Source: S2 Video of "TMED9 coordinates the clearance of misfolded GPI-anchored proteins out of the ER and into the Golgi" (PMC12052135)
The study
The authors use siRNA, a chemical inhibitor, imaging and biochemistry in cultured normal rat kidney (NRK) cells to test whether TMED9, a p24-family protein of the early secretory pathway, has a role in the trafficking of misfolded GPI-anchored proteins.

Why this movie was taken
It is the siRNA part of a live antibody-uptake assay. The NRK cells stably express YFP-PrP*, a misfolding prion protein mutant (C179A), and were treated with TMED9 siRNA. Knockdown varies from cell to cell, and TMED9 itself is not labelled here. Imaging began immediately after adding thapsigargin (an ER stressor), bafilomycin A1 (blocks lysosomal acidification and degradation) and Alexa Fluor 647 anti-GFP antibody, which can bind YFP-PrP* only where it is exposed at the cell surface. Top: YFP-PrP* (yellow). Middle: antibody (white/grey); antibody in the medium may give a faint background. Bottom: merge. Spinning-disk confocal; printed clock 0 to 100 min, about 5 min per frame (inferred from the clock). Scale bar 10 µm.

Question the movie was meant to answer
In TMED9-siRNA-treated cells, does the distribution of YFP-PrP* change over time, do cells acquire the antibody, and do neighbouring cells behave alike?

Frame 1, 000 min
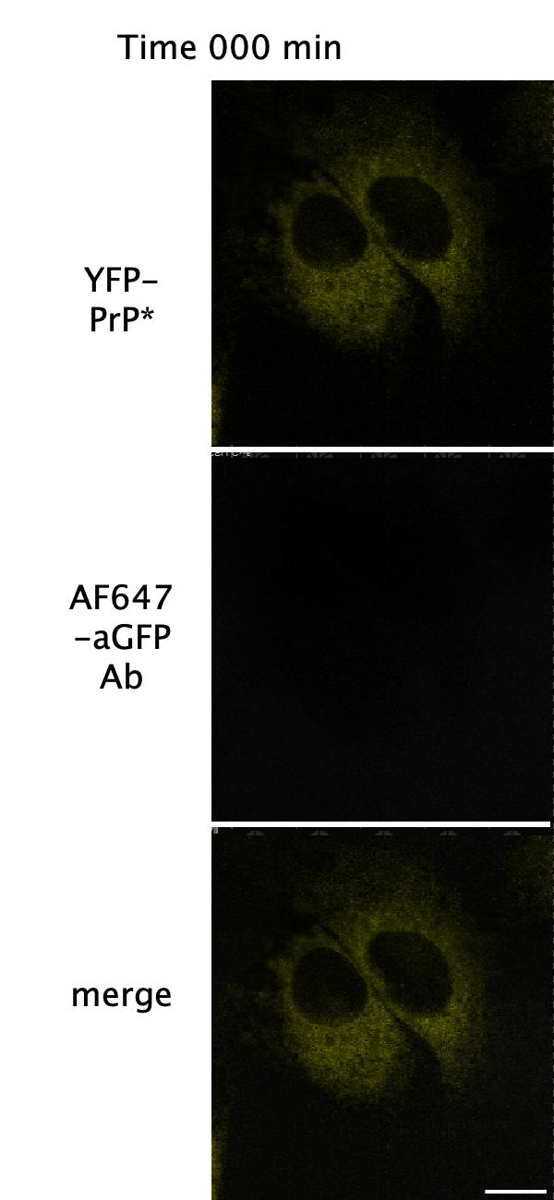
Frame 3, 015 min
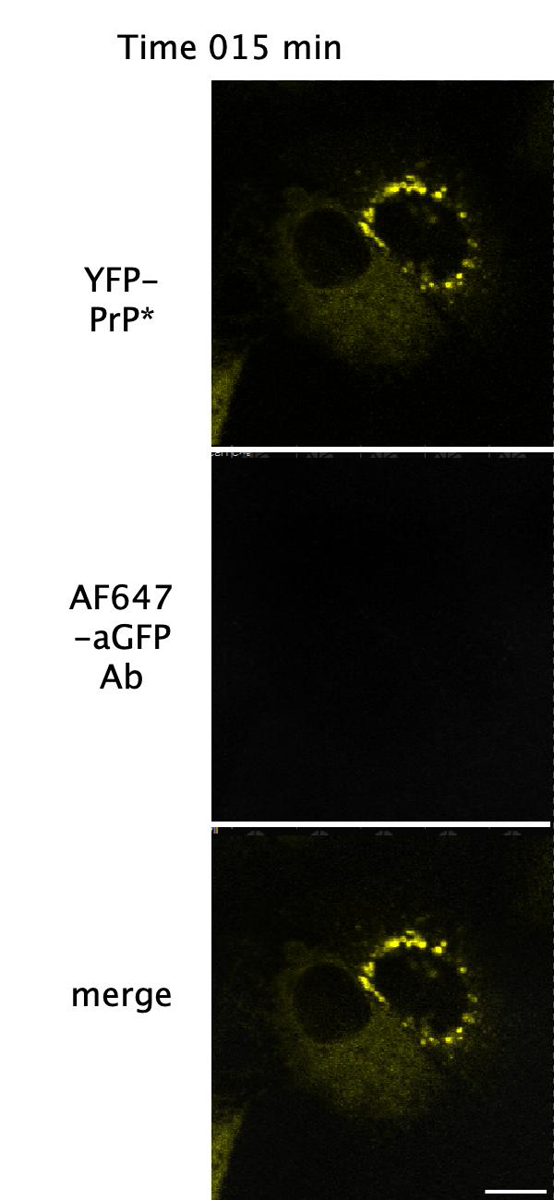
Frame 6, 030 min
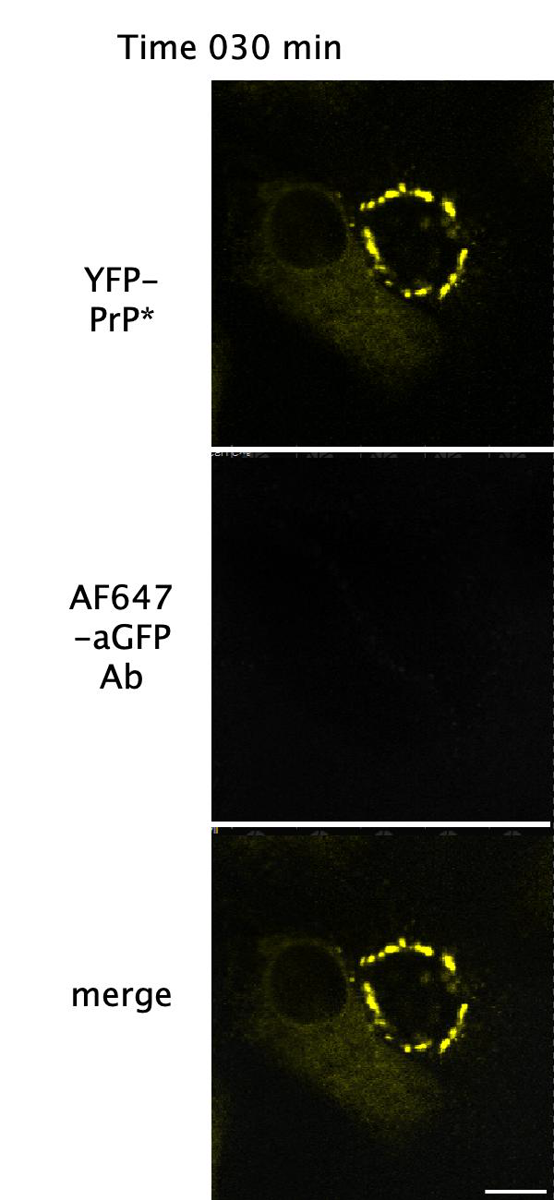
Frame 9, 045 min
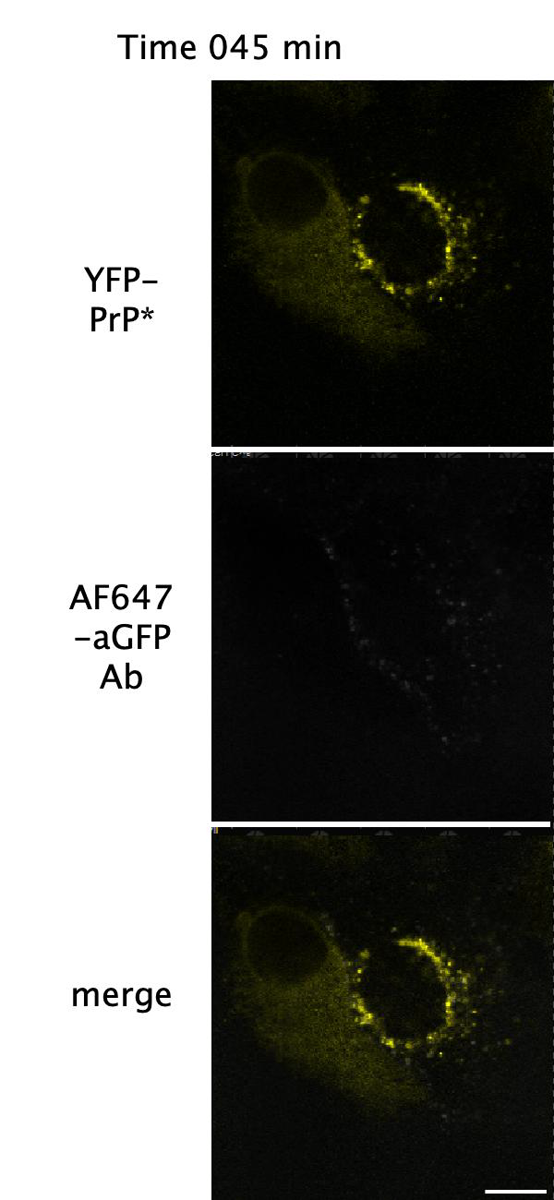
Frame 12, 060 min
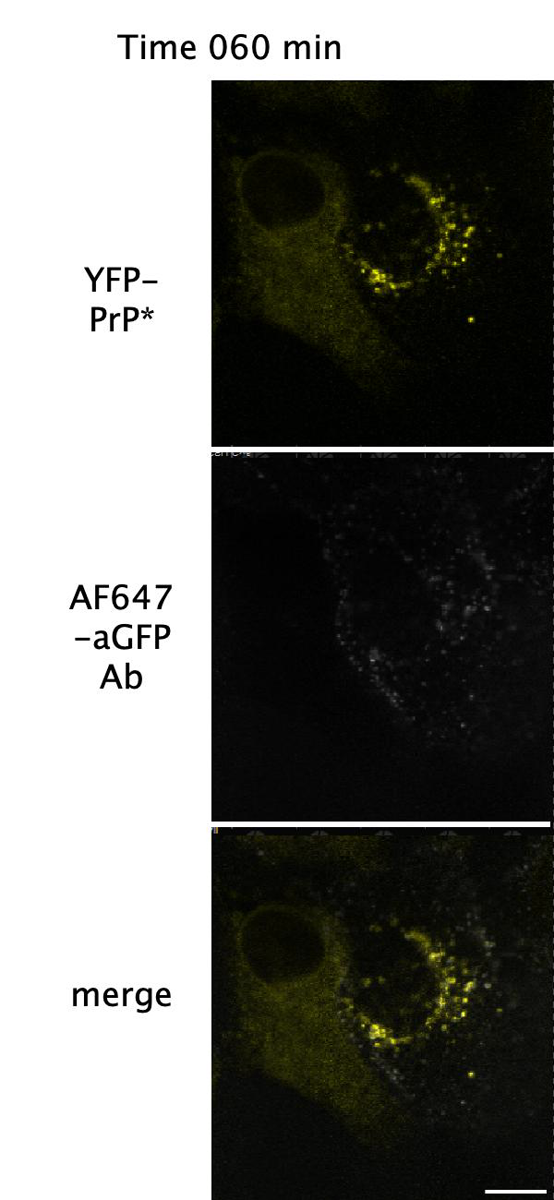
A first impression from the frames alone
Nearly all-or-none split: one ER empties while the touching neighbour releases no visible cargo. Seen: both cells start with similar diffuse YFP-PrP*. By frame 2 one has puncta, and by frame 4 its diffuse pool is nearly gone. The neighbour forms no clear export puncta through frame 20, and diffuse cells at the edges also show none. No cell with partial export is evident. Established: siRNA knockdown varies between cells, and ER release of this cargo is stress-dependent. Inference: graded TMED9 depletion could yield a switch-like outcome if export needs a threshold of TMED9, for example for p24 oligomer assembly. Alternatively, the cells may differ in thapsigargin response or cell state. With two well-followed cells, a bimodal response is only a hypothesis.

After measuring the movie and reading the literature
Neighbouring cells split because gene knockdown was patchy
After a stress drug, one cell ships a misfolded protein out of its endoplasmic reticulum while the one touching it shows no visible export for 100 minutes; the authors chose this field to show one cell that looked fully depleted of TMED9 and one that did not.

TMED9 was not measured in these two cells, so what follows about cause is inference; what is seen is the split itself, in one pair of cells from one selected movie.

The contrast is real. Within 10 minutes of thapsigargin the right cell gathers YFP-PrP* into bright perinuclear spots. The left cell shows no lasting rise in spots above its own frame-1 noise over 100 minutes, although artificial spots about a quarter as bright as the exporter's were recovered in every frame. Antibody accumulates on the exporter (3.2 to 27.5), while the retainer stays below the medium level.

Several measurements temper the first description. The exporter's diffuse pool looks almost gone by eye, but in a thin peripheral ring near background it fell by only about half. The retainer dims by about a third in the first 20-25 minutes and further later; its total signal is similar at frames 5 and 20 but wanders between, so a small slow loss is not excluded. It also starts brighter than its neighbour. Of the edge cells, the lower-left one leaves by about frame 7. The faint upper-right one loses YFP slowly and gains punctate antibody, against the statement that edge cells release nothing.

The explanation is already printed. The S2D legend says this field was chosen to contain one complete-knockdown and one incomplete-knockdown phenotype. The pair therefore cannot say how often cells split or whether the response is bimodal. The paper gives frequencies: 34.4% of 180 siRNA cells export, against 136 of 136 controls. It also stained TMED9 in single cells after uptake: 10 of 10 TMED9-positive cells took up antibody and 0 of 23 depleted cells did, close to the check proposed by the first reader. An earlier paper showed the same adjacent-cell split after depletion of the partner receptor Tmp21.

Only the threshold idea remains, and its test is missing. In Fig 3G, TMED9 values themselves form two groups with none in the gap, so a two-state input explains a two-state output. Two partial-knockdown cells in S3A seem cleared, which shows at most that partial TMED9 can suffice. The knockdown also lowers TMP21 and TMED2, so any threshold could belong to the complex. The printed TMED9 siRNA number matches one printed earlier for rat Tmed10, probably clerical.

Verdict: a genuine, expected illustration of patchy knockdown, already reported and counted. No new finding is claimed.

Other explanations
1. Threshold (switch-like) dependence on TMED9, as an addition to patchy knockdown: about 10%. The needed test, cells at intermediate TMED9, is missing. For: uptake in Fig 3G forms two clusters (33 cells). Against: TMED9 itself forms two clusters with an empty gap of roughly 720-870 units, so a two-state input suffices. S3A arrows mark 2 partial-knockdown cells with little YFP at 90 min, showing at most that partial TMED9 can suffice. The source describes partial knockdown as giving partial export, and the original reports a weaker TMED9 phenotype; both are population results.
2. Loss of TMP21/TMED2 is the immediate cause in the retainer: about 25%, inside the main reading, not exclusive of it. The authors raise it and turn to BRD4780.
3. Different thapsigargin response or cell state, without a p24 difference: about 5%. Against: 136 of 136 control cells export. Not testable in this movie.
4. Unequal starting load: about 3%. For: the retainer is about 1.6-2 times brighter near the nucleus. Against: bright cells export in S3, though gains are not comparable.
5. Focus, drift, bleaching or display artefact: under 2%. Against: both cells share each frame and injected puncta are recovered.

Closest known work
Nearest: PMC12052135 (source, opened): same field, same claim, counts and single-cell plot. Nothing in the observation is left as new; only the untested threshold idea remains.
PMC4121523 (opened): same cargo in NRK cells, Tmp21/TMED10 knockdown, adjacent depleted and non-depleted cells; ER-localised in 133 of 133 depleted, Golgi-localised in Tmp21-expressing cells (n = 117). Differs in the p24 member.
PMC10499038 (opened): all Tmp21-depleted cells retain YFP-PrP* (n = 53 with thapsigargin, 107 with DNJ). Differs in p24 member and one trigger.
PMC6541436 (opened): TMED10/TMED2 strongly required, TMED9 weaker; nanobody uptake, unstressed, population readout.
PMC11414720 (opened in passages): TMED9 octamers and larger oligomers; about cargo entrapment, not export dose-response.
PMC7291304 (not opened): yeast p24 complex in selective ER export.

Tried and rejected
- First mask mixed the two cells in frames 1-4 and clipped the retainer at left; its early numbers are not used.
- One script gave no output and was repeated.
- A claim that the retainer's total is constant is withdrawn: end values match, but intermediate values range 309k-442k.
- 'Exporter ER emptied' as a measured statement is narrowed: the ring shows about a halving, near background.
- Using the edge cells as extra retainers: one leaves early, one gains antibody.
- Searches for a threshold or bimodal export response found nothing relevant; the search covers titles and abstracts, so absence is weak evidence.

